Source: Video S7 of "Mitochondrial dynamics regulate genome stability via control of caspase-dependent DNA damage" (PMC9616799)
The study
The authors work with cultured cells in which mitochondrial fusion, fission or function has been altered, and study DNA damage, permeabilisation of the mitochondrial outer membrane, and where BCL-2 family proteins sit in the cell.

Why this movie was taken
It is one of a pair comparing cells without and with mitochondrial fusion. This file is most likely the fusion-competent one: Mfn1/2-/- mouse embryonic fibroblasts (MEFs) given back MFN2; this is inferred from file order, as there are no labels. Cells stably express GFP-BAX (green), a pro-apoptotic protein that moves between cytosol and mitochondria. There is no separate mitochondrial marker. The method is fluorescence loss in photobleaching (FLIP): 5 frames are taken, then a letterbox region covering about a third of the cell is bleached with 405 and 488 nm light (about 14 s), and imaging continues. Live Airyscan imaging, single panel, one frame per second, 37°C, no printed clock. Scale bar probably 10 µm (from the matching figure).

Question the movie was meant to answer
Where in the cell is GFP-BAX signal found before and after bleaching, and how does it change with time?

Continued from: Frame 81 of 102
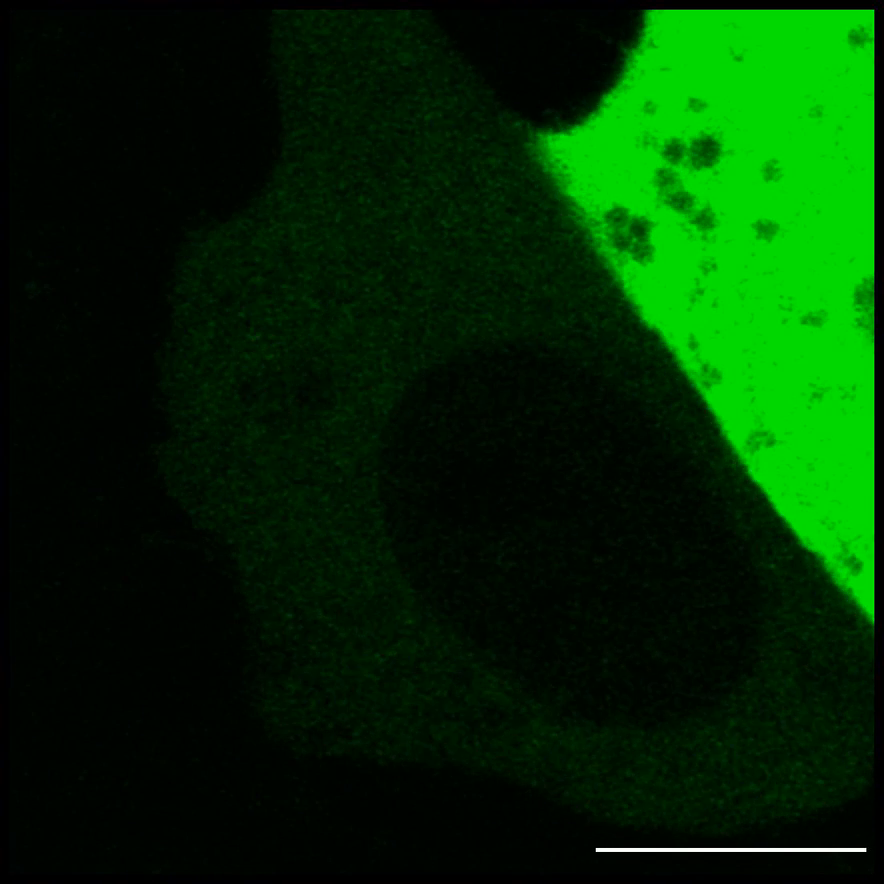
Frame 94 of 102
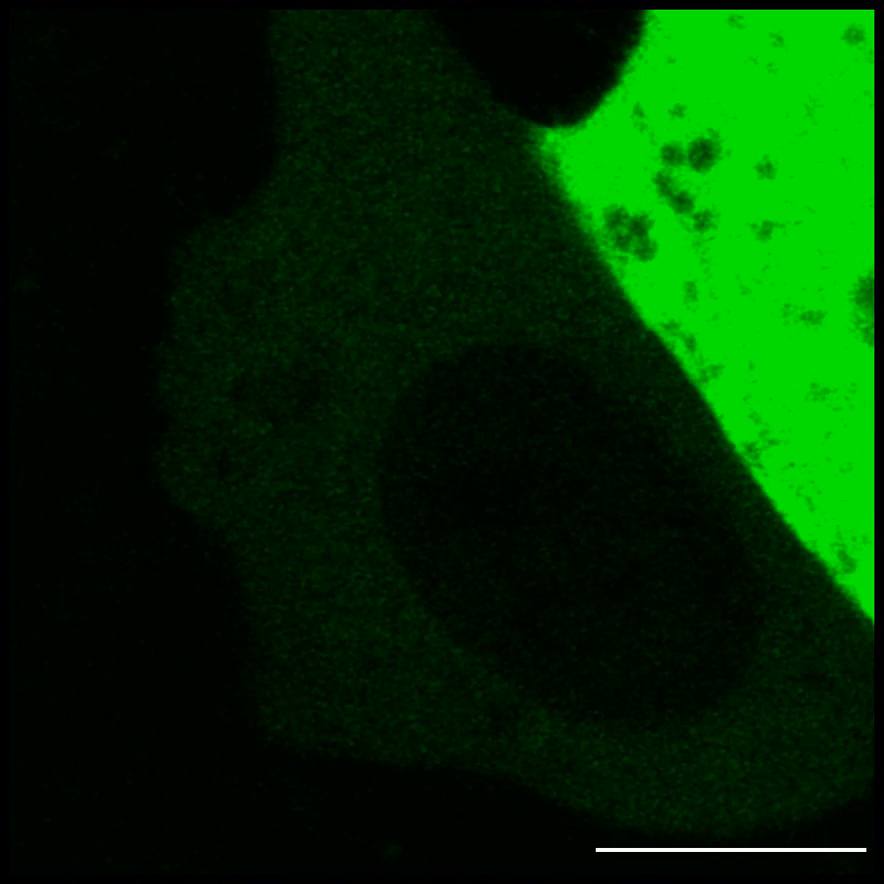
GFP-BAX in the bleached cell's cytoplasm remains one evenly mixed pool, only slightly dimmer than before, and the nucleus is still filling from it. Nuclear signal reaches about 28% of the cytoplasm 88 seconds after the first post-bleach frame, and the nucleoli are now clear dark areas within it. The rise has slowed a little, perhaps because the difference across the envelope is shrinking.

No rods or threads have come back. Reappearance would have suggested that a focus shift had hidden a stable mitochondrial pool, and the sharp nuclear edge shows that focus has held, so their continued absence favours weak, exchanging binding. A faint patch beside the excluded organelles is the only retained signal that still stands out.

Organelles that exclude the protein keep moving: the distinct holes beside the nucleus regroup and look more diffuse by the end, probably as vesicles shift within or through the focal plane. In the neighbour, the large clusters hold their places while small ones along the border rearrange. Neither cell shrinks or blebs, and no new BAX clusters form in the bleached cell, so there is still no visible sign of apoptosis.

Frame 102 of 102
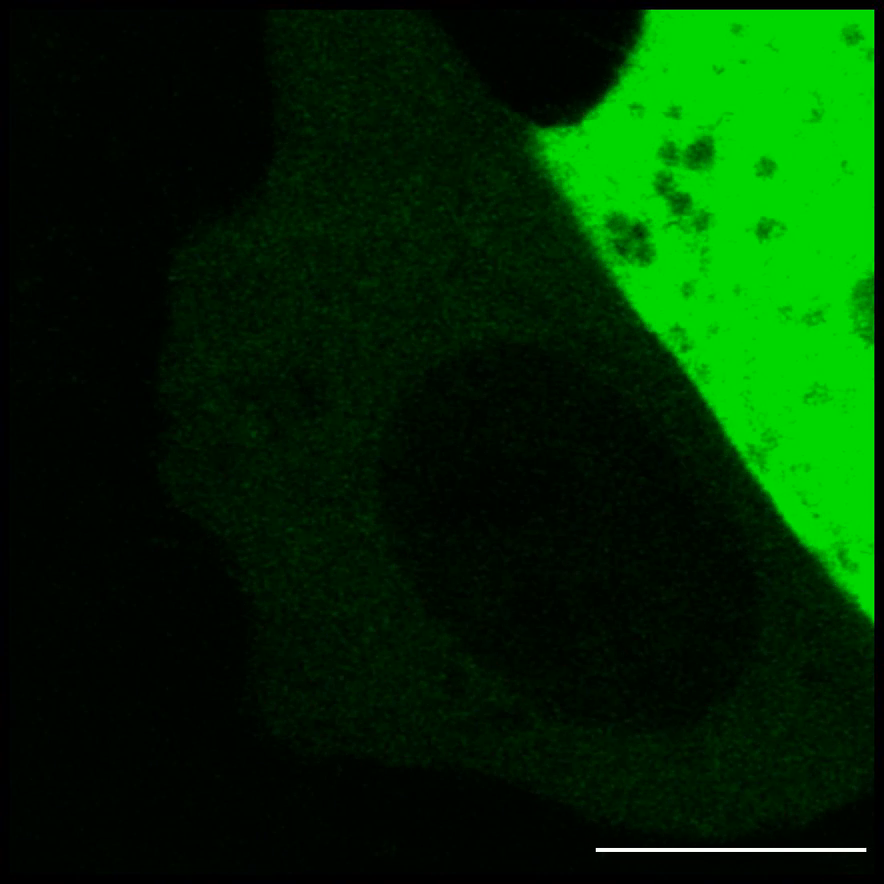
GFP-BAX in the bleached cell ends the movie as an evenly mixed, mobile cytosolic pool that is still seeping into the nucleus. No rods or threads return over these last eight seconds, and a faint patch beside the excluded organelles is the only retained signal left. The nucleus, with its nucleoli dark, stands at about 30% of the cytoplasm 96 seconds after the first post-bleach frame.

Across the whole movie, most BAX behaves as soluble protein in both cytoplasm and nucleus. A second, probably mitochondrial pool outlasted the bleach in the upper cytoplasm and then faded smoothly, halving in contrast about every 14 s at first. The bleached cell's total signal stayed within about 10% and the nuclear edge stayed sharp, so exchange of weakly bound, inactive BAX explains the fading better than imaging bleaching or focus drift. Nuclear refilling is slower, with a half-time of roughly three minutes, as expected if the pores delay a 48-kDa protein. The clipped baseline prevents measuring how large the bound pool was.

Excluded organelles beside the nucleus and along the neighbour's border keep shifting, while the neighbour's large clusters hold their places. Neither cell blebs or shrinks, and the bleached cell forms no new BAX clusters. Whether MFN2 shapes this behaviour needs comparison with several fusion-deficient cells.

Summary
GFP-BAX in this living fibroblast is mainly a mobile, soluble protein. For five baseline frames it fills the cell, including the nucleus except for two nucleoli, but clipping hides any mitochondrial enrichment. About 14 s of bleaching drains most signal from one cell, far beyond the probable box, and empties the nucleus, while the neighbour stays saturated (frame 6). Surviving soluble BAX then diffuses back through the drained cytoplasm: haze appears within 3 s (frame 9) and is nearly even by 23 s after the first post-bleach frame (frame 29).

A web of rods, threads and spots, probably mitochondria holding BAX, outlasts the bleach in the upper cytoplasm. Its contrast then halves about every 14 s: half remains at frame 29 and about a third at frame 42. One spot stays visible to about frame 66, and a faint patch beside excluded organelles to the end. The cell's total signal stays within about 10% and the nuclear edge stays sharp, so weak binding that exchanges with mostly bleached cytosolic BAX explains the fading better than focus drift or imaging bleaching. The nucleus refills slowly, from background to about 30% of the cytoplasm by frame 102. No new BAX clusters, blebbing or shrinkage appear, so nothing suggests apoptosis.

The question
The movie answers this partly. Before bleaching, GFP-BAX is throughout cytoplasm and nucleus, but its split between cytosol and mitochondria cannot be read (frames 1–5). After bleaching, most is lost, showing a largely mobile pool. The remainder is diffuse cytosol plus mitochondria-like structures above the nucleus (clear in frames 6–30), which fade into an even haze over about a minute, while the nucleus slowly regains signal throughout. So no large, stable mitochondrial pool is visible in this plane, but without a mitochondrial marker or unclipped baseline the bound fraction is unknown. A matching FLIP movie, probably the fusion-deficient cell, shows separate rings instead of rods and threads, and they fade somewhat more slowly (half-time about 21 s by the same measure). One cell of each, with inferred genotypes, cannot show what MFN2 does.

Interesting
1. The nucleus regains BAX steadily. Its signal rises almost linearly from frame 6, reaching about 7% of the cytoplasm at frame 29, 15% at frame 55 and 30% at frame 102, on course for a half-time of roughly three minutes. The nucleoli reappear as dark areas where they lay before the bleach, so this is not out-of-plane haze (high confidence in the rise). Slow pore passage is the likely cause, since 40–60 kDa is often cited as the passive limit (PMC9437005); bleached GFP regaining fluorescence could contribute, as photoswitching is known to distort such recoveries (PMC4169462). Test: bleach the whole cell and then only the nucleus, measure for several minutes, and compare with a similar-sized inert GFP fusion.

2. The free edge of the bleached cell is remodelled. It moves outward by about 0.5–0.9 µm beside and above the nucleus and along the extension between frames 13 and 101, but draws in by about 0.7 µm lower down, while the nucleus shifts by no more than about 0.1 µm. Active protrusion and local retraction are likely (moderate confidence), suggesting the cell tolerated the bleach. Test: label actin and compare edge speed with unbleached cells.

3. The neighbour's excluded organelles stand out more after the bleach: the dim fraction of its cytoplasm doubles by frame 6 and keeps growing until about frame 29. The neighbour may have lost some fluorescence, perhaps to stray bleaching, or its focus may have shifted (low confidence). Test: unsaturated imaging with endolysosomal and lipid-droplet dyes and a distant control cell.

